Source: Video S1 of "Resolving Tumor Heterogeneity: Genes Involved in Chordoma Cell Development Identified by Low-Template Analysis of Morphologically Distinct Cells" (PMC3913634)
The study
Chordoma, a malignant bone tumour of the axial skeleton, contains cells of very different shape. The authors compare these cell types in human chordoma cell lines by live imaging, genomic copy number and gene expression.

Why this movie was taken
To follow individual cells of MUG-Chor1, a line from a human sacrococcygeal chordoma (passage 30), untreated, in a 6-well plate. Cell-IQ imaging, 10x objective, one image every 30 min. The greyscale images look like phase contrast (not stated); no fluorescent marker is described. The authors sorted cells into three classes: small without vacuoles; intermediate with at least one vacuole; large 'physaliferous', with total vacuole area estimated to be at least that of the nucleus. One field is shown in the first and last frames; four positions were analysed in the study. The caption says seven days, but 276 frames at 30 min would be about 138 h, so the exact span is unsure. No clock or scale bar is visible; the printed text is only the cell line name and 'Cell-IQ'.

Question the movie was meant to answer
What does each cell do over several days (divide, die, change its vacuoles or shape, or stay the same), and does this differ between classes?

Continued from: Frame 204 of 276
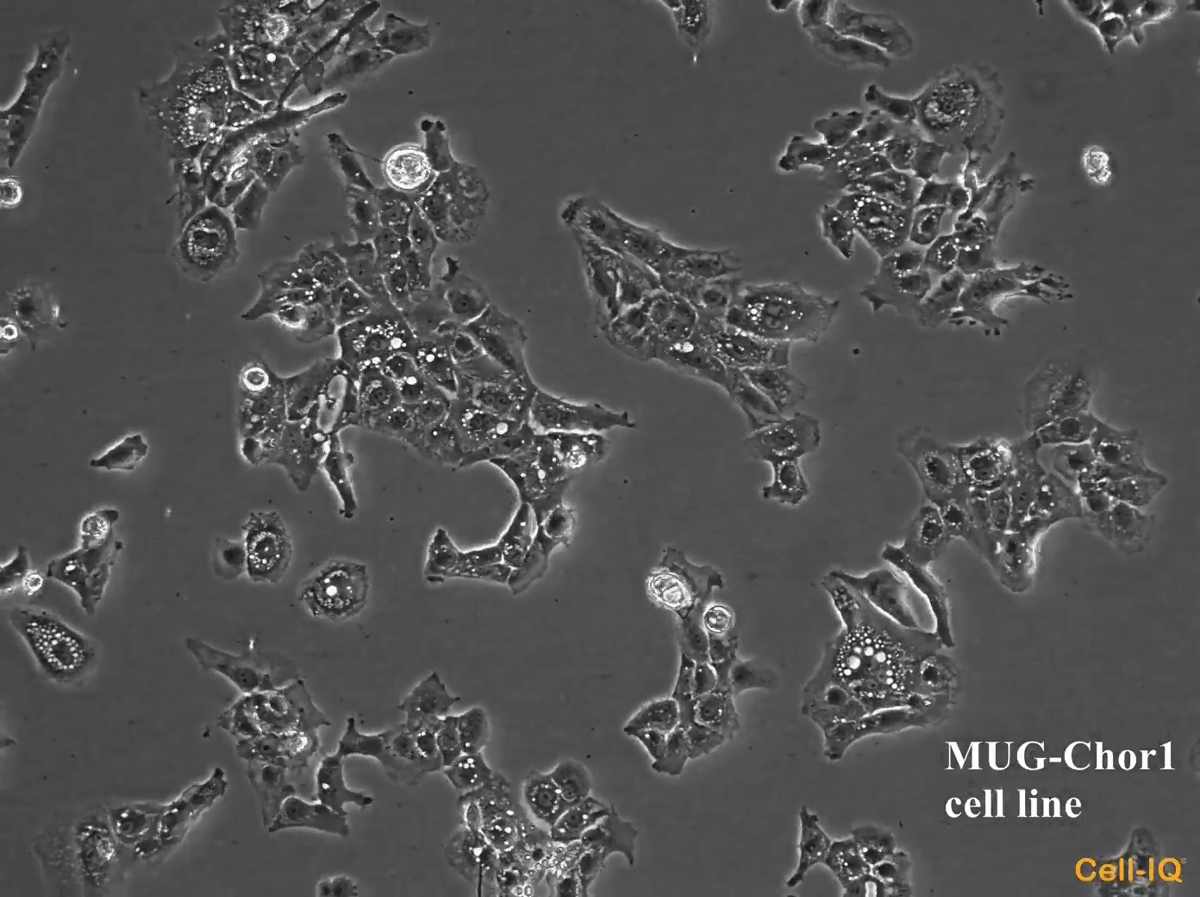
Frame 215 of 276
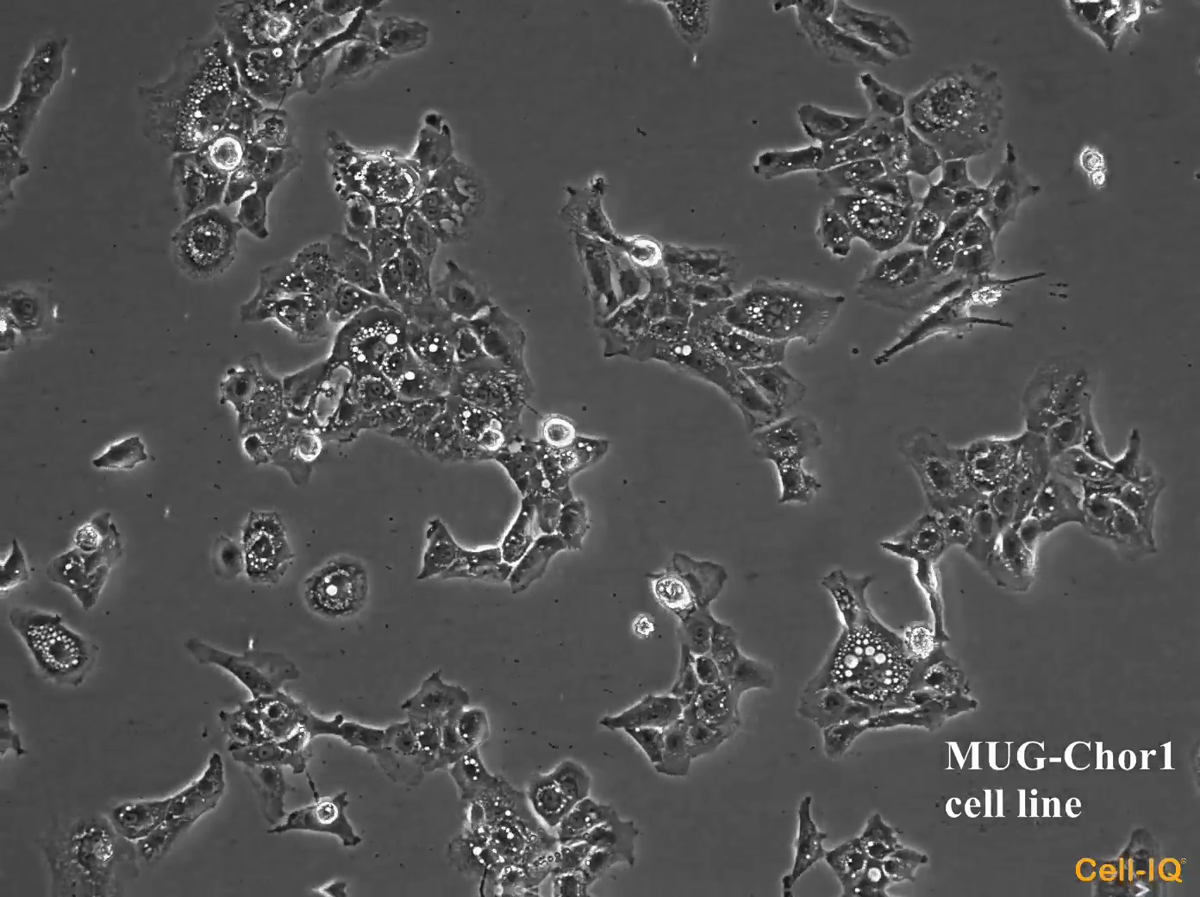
The densest physaliferous cell now leaves its rounded state alive, with its vacuoles and apparently with two nuclei, strong evidence that it went through mitosis. After about 3.5 hours as a ball, it breaks into several irregular lobes 2 hours into this interval, is two-lobed half an hour later, then draws back into one outline and flattens over the next 3 hours. Two rounded nuclear regions, each edged by inclusions, then lie side by side in it. Lobing this quick fits anaphase and an attempted cytokinesis; with no border yet between the two regions, it may have become binucleate or may still be separating.

The left-island ball flattens within about 2 hours, so its long rounding was reversible. In the lower central cluster, the smaller of two round cells shrinks to a granular remnant and separates, probably dying.

Several spindly cells lose adhesion and round up, notably at the right side of the central chain and beside the right-hand physaliferous cell. That physaliferous cell stays spread and vacuolated. The ragged cell at the upper-right island's edge draws away into thin processes.

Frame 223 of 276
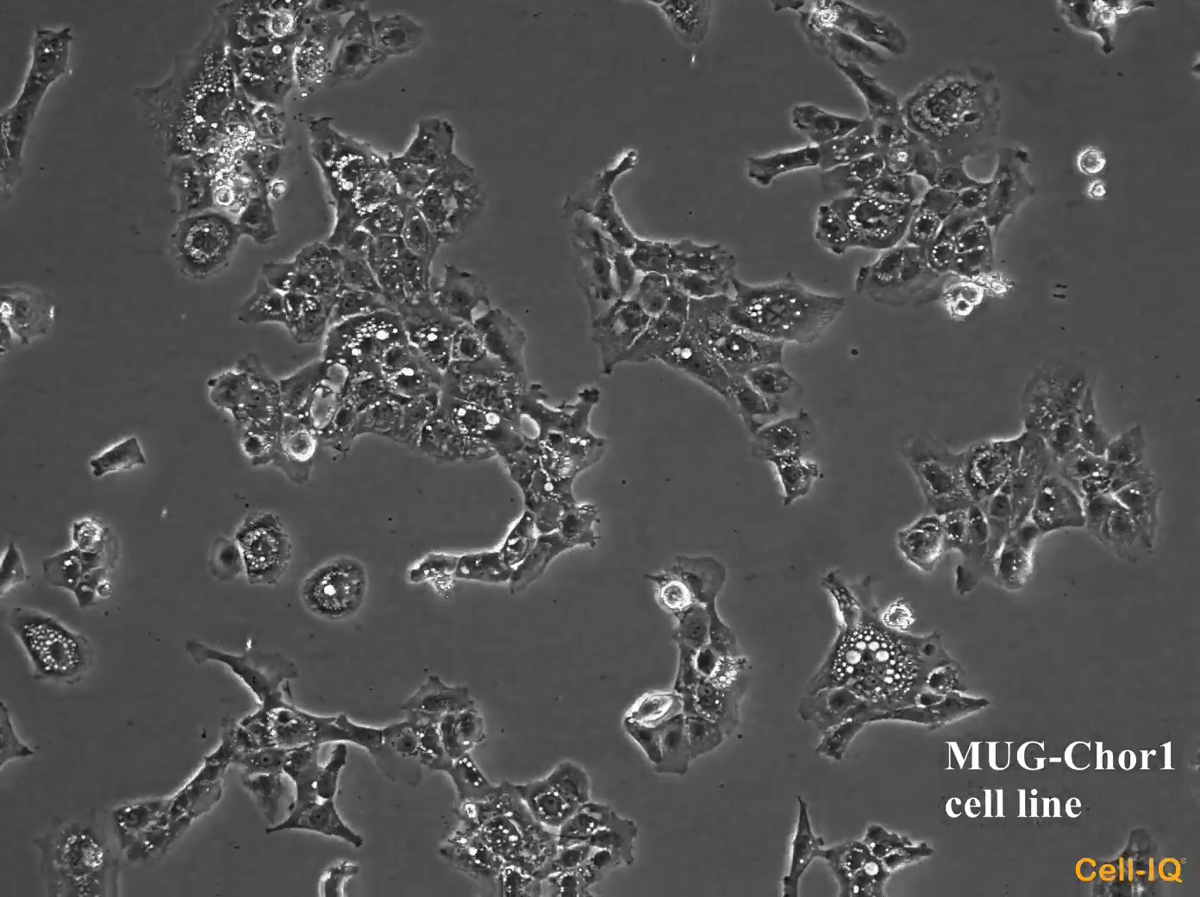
Several small cells now leave mitosis-like rounding while others disintegrate, so proliferation and death run side by side over these 4 hours. The spindly cell linking the right-hand islands gives the fullest sequence: it draws into a ball trailing a thin retraction fibre within about 1.5 hours, becomes two lobes an hour later, then spreads against the upper island, breaking the link. This strongly suggests cytokinesis, though spread daughters are not clearly separable. Round cells at the right of the central chain, in the central island and at lower left flatten faster.

By contrast, a ball in the upper-left island, below the cell that filled with vacuoles earlier, breaks into granular, blebbed bodies by 1.5 hours, and the one touching the right-hand physaliferous cell blebs and detaches; both are probably dying. The ragged cell at the upper-right island collapses into a ball, then becomes lobed, its fate open.

In the densest physaliferous cell, the inclusions gather into two arcs around two nuclear regions that begin to draw apart, so a delayed separation into daughters is possible. The right-hand physaliferous cell stays spread with abundant vacuoles, and the vacuolated disc-shaped cell remains round.

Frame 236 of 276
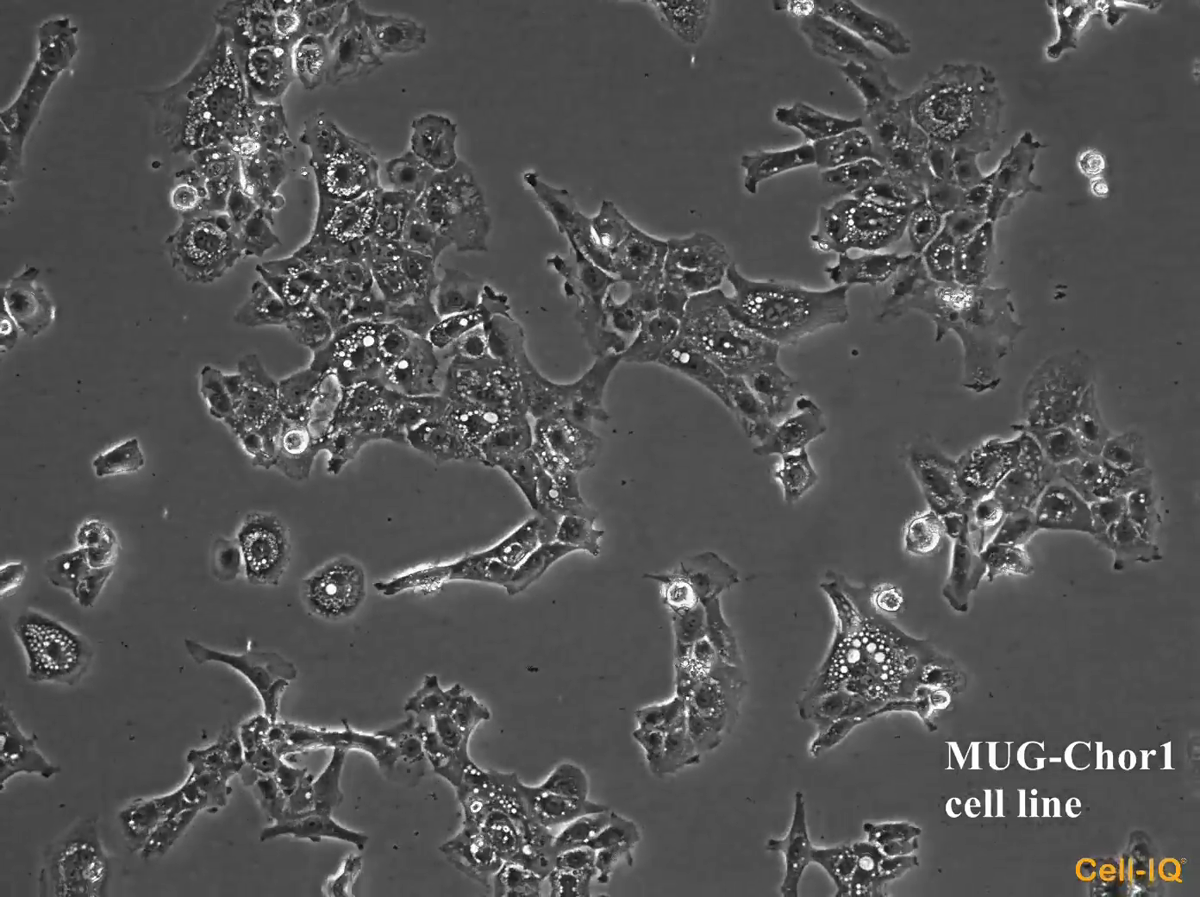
The densest physaliferous cell now resolves into two vacuole-ringed cells. Each of its two nuclear regions gathers a complete ring of inclusions within about 2.5 hours, and by 5 hours a curved border runs between them. A heavily vacuolated cell has thus apparently given two physaliferous daughters, each keeping an ample share of the vacuoles, though hours passed between its rounding and a visible border.

A cell at the lower end of the lower central cluster gives another clear sequence. It becomes a ball within an hour, shows two lobes with a furrow by about 3 hours and flattens by 4.5, as expected if cytokinesis is followed by rapid readhesion.

Migration also rejoins neighbourhoods: cells of the central chain and central island make contact within about 2 hours, then broaden the bridge, probably by stabilising new cell-cell adhesions. The chain's lower tip extends a long protrusion.

At the upper-right island, the collapsed, lobed cell is replaced by a broad spreading cell area carrying refractile granules. Recovery or a neighbour spreading over remains would both fit.

The right-hand physaliferous cell stays spread and vacuolated while its spindly neighbour retracts and rounds. The vacuolated disc-shaped cell is unchanged but not highly refractile, so poor spreading fits better than mitotic arrest.

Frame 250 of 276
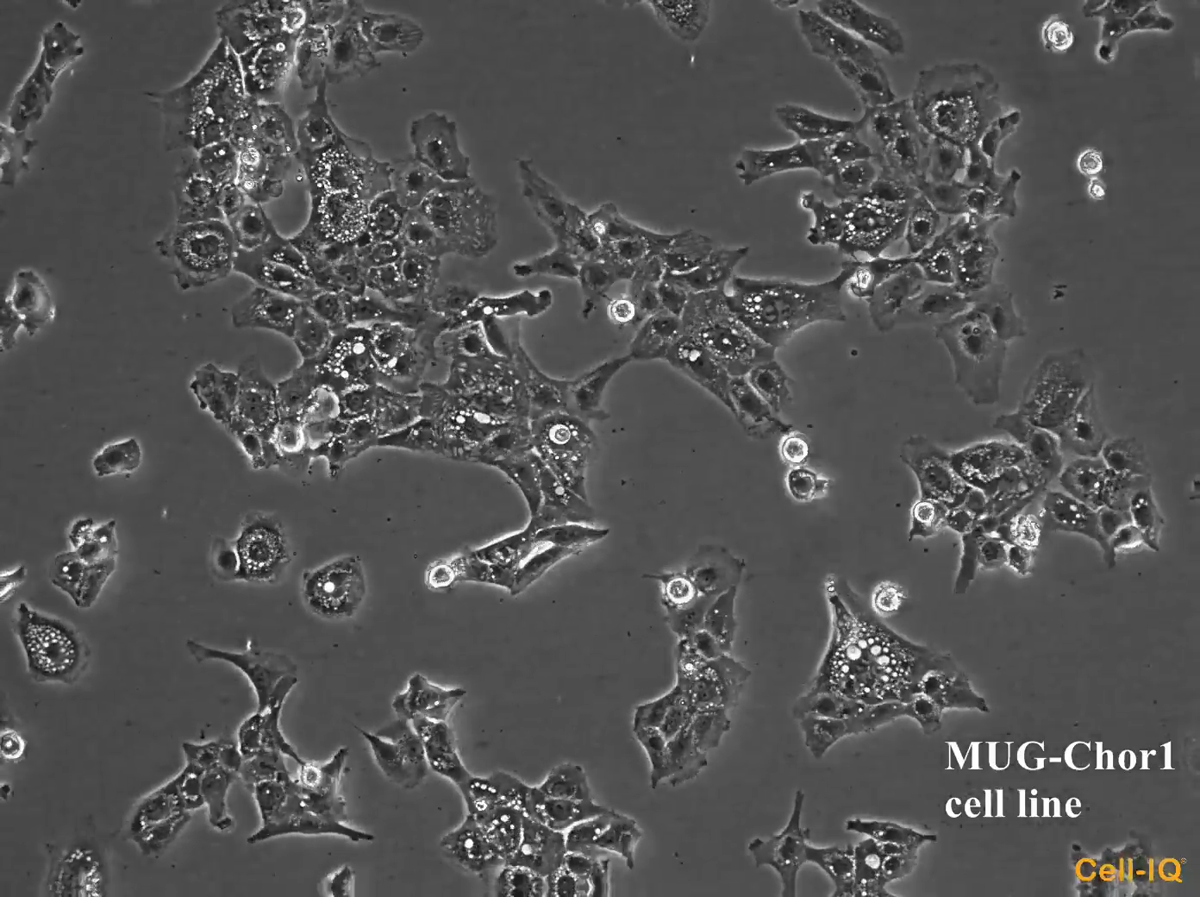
The two vacuole-ringed cells that came from the densest physaliferous cell keep a clear border for the first 3 to 4 hours, then lose it. By the end their inclusions touch in a figure of eight around two nuclear regions. Either cytokinesis was incomplete and the two have rejoined, which would leave a binucleate cell, or one now overlaps the other.

Elsewhere several cells run a brief, mitosis-like rounding cycle. At the lower edge of the right-hand island, a cell becomes a ball, appears as two small bright lobes soon after and flattens, consistent with cytokinesis; a different cell there rounds later and turns granular, perhaps dying. An upper-right island cell also rounds and flattens within about 2.5 hours.

A vacuolated cell at the right of the central chain develops a bright-edged ring in its nuclear region about 4 hours in, which then thickens. A new large vacuole or an internalised body would both fit.

The chain's lower tip touches a disc-shaped vacuolated cell, then withdraws as its end cell rounds. The central island's outer cell changes from widely spread to a ball within 1.5 hours, and at lower left a bridge breaks as its cells contract.

At the upper-right island, the refractile granules move off the broad cell, favouring a neighbour spreading past remains over recovery. The right-hand physaliferous cell keeps its vacuoles.

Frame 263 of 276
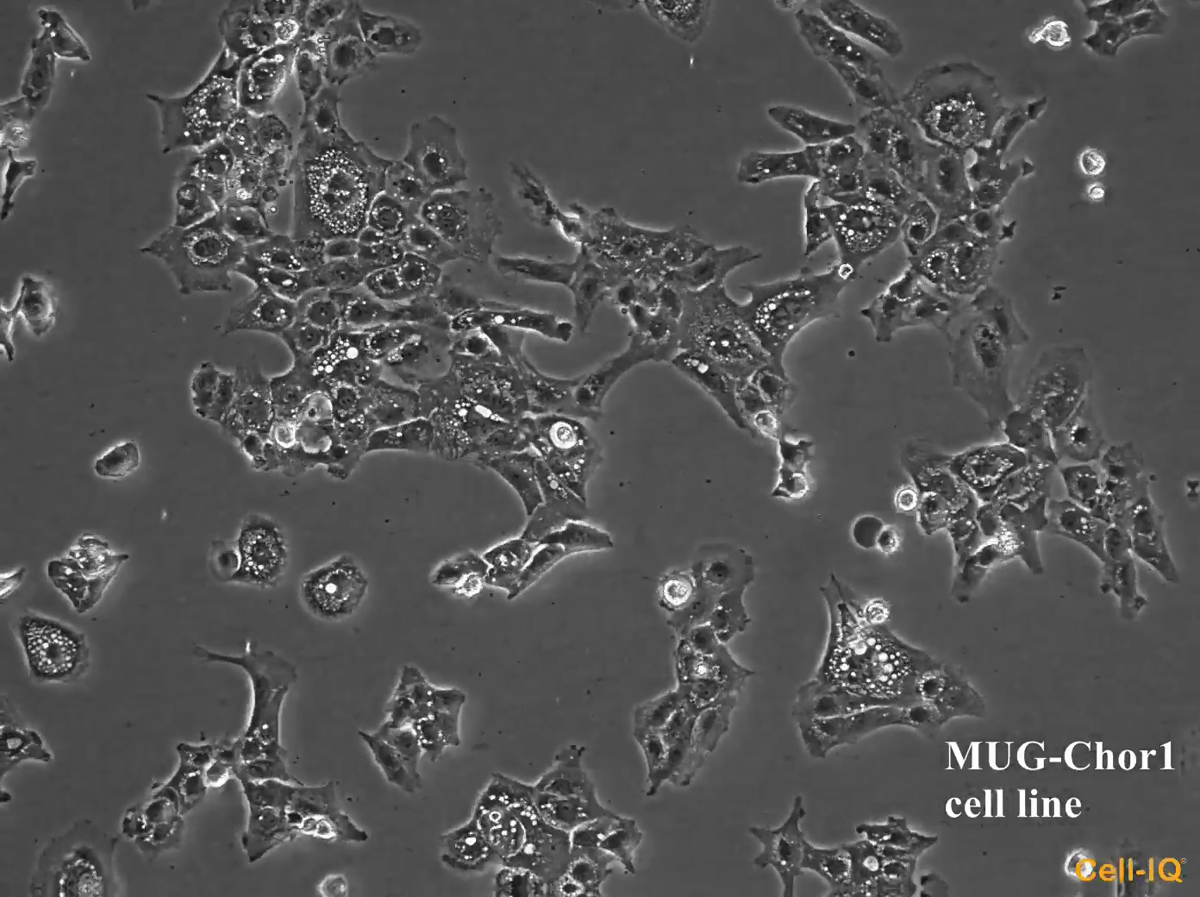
The two vacuole-ringed halves of the densest physaliferous cell merge further into one mass of inclusions. Two nuclear regions now lie close together, parted only by a row of vacuoles, with no cell border visible. This favours failed or reversed cytokinesis and a binucleate physaliferous cell; in other animal cells cytokinesis failure yields genetically unstable tetraploid cells (PMC9688779).

Two cells of the central island appear to divide normally after different spells as balls. At the island's lower tip, a cell stays round for at least 4 hours, then shows two touching lobes and stretches and flattens within 2 more. Its lower part abuts a separate small cell, so I cannot assign the daughters. The island's inner ball, round for at least 4.5 hours, also becomes lobed, then flattens among small, close-bordered cells.

The granular cell at the right-hand island's lower edge swells into a smooth, phase-dark balloon and detaches with a refractile remnant. This supports the suspected death and suggests failing membrane integrity and water entry, probably late or secondary necrosis.

Contacts keep turning over: the vacuolated cell linking the central and upper-right islands draws back past a small refractile remnant, whereas a flat cell extends to the right-hand island. The bright ring in the chain cell persists and encloses a smaller round body.

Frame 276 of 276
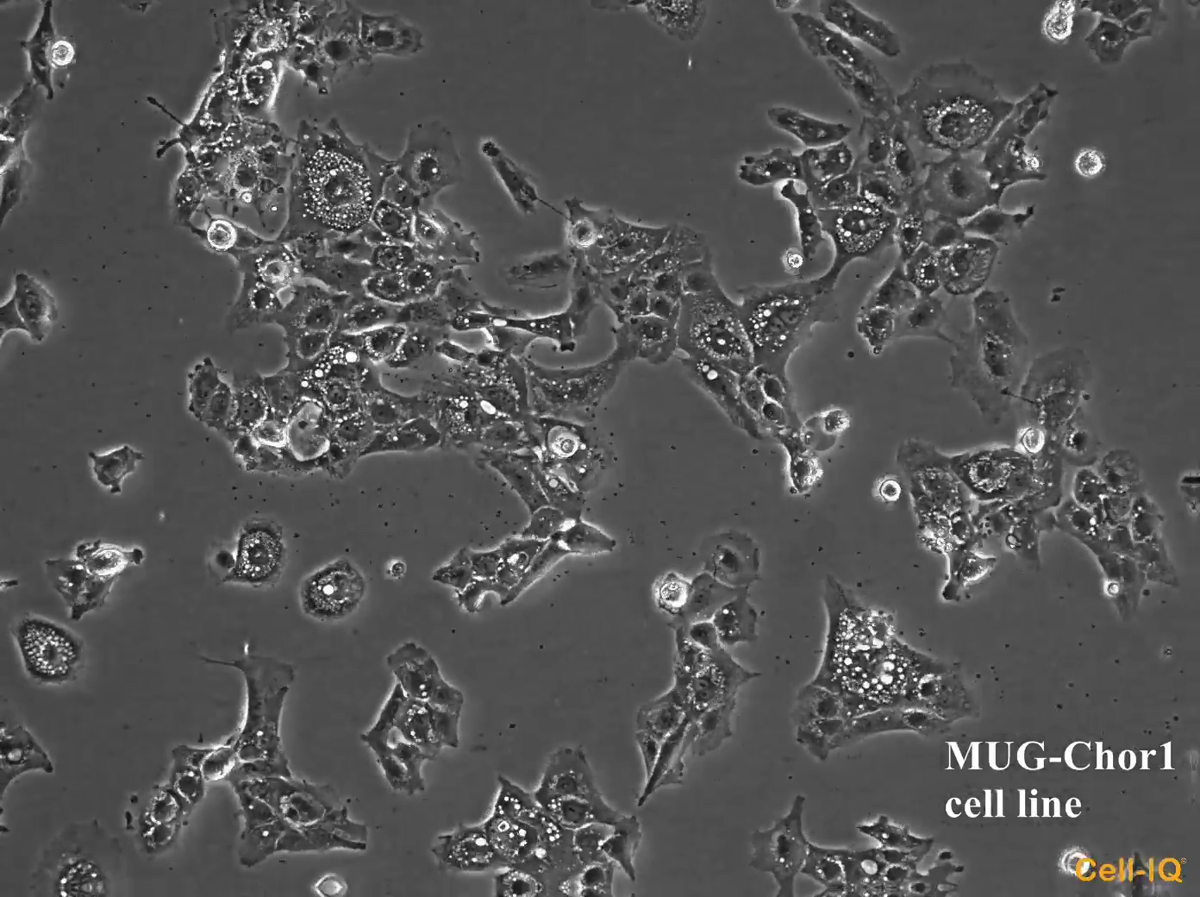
A cell beside the densest physaliferous cell goes through a brief, mitosis-like cycle. It becomes a ball by 3.5 hours into this interval, is lobed about 2 hours later and flattens soon after, as rapid cytokinesis and readhesion would produce, though spread daughters are not traceable. The inclusion-bearing cell at the left island's margin rounds within 2 hours but stays round to the end, so its fate is open. A cell at the top of the right-hand island does likewise.

The ring in the chain cell widens into a broad compartment with a round body to one side, which fits a swelling vacuole around an internalised cell or debris.

The dying balloon and its remnant drift to the central island's lower tip and stick there by about 3 hours. The remnant persists, so engulfment is not shown. The flat cell's new bridge to the right-hand island fails, leaving a thin retraction fibre.

Both large physaliferous cells end spread and vacuolated, the densest as a single broad mass. Across the movie, smaller cells give most divisions, but an intermediate cell becomes physaliferous, one physaliferous cell leaves two successors, and the densest divides only temporarily. The classes are therefore neither fixed nor non-cycling, though physaliferous cytokinesis looks slow and error-prone.

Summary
MUG-Chor1 cells proliferate, die, migrate and remodel vacuoles on different timescales, turning scattered islands into broader, cell-richer sheets. Times follow frame number; a probable recording gap of about 4–6 h near 72 h makes the true span somewhat longer.

A small ball at upper left cleaves within the first 2 h, and small cells give most divisions throughout: rounding, two lobes, then respreading, usually within 2–5 h. Bursts occur near 28–33 h, 51–57 h and after 73 h. Other rounded cells bleb, fragment or balloon, so death runs alongside growth; some recover after long rounding.

Vacuoles change more slowly. The two main compartments of the "signet ring" cell swell over the first 36 h without fusing. From about 42 to 52 h an upper-left intermediate cell surrounds its nucleus with new inclusions and becomes physaliferous. Vacuolated cells also divide. A chain intermediate cell splits at 27–30 h and both daughters carry inclusions. The annotated physaliferous cell rounds at about 59 h, is two-lobed at about 65 h and later leaves two bordered cells. The densest one rounds at about 99.5 h, lobes at about 103.5 h, shows two ringed, bordered cells by about 116 h, then merges again into one mass. The right-hand one accumulates inclusions without visible division.

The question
The movie answers it largely by example: individual cells divide, die, gain vacuoles or stay much the same, and fates differ in tendency between classes. Small cells supply most divisions (frames 2–4, 62–66, 72–80, 103–116, 136–142). Intermediate cells divide (55–60), become physaliferous (85–140) or round for over 20 h and probably die (56–134). Physaliferous cells mainly persist, but two go through mitosis-like cycles (118–183, 199–276), so the class is neither fixed nor inert. One field, crowding and the jump at 145–146 prevent reliable rates, and nuclei and membranes are unlabelled.

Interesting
1. The densest physaliferous cell rounds and lobes, forms two vacuole-ringed cells with a border (frames 230–244), then loses that border and becomes one mass around two nuclear regions (250–263). Cytokinesis may have failed late, giving a binucleate or tetraploid cell; overlap is the alternative. Confidence: moderate. Test: image labelled histones and membranes, then measure DNA content.

2. The "signet ring" compartments can be followed from frame 1 into one large, pale space (frames 132–276), beside which a cell stays round from frame 48 until its remains break up near 186–196. A late ring enclosing a round body in a chain cell (244–276) looks similar. These could be giant vacuoles, spaces between cells, or cell-in-cell structures such as entosis, in which the inner cell lies in a large vacuole (PMC7563411). Confidence: low. Test: confocal imaging with membrane dye, fluorescent dextran and junction markers.

3. The annotated physaliferous cell is packed with inclusions before rounding (frame 117) but has about a dozen afterwards (144), shared unequally between two successors, and the larger rebuilds its ring (162–210). Division may reset the vacuole load through sharing plus fusion or loss. Confidence: moderate. Test: track labelled vacuole membranes through mitosis, with neutral-lipid dye to exclude droplets.

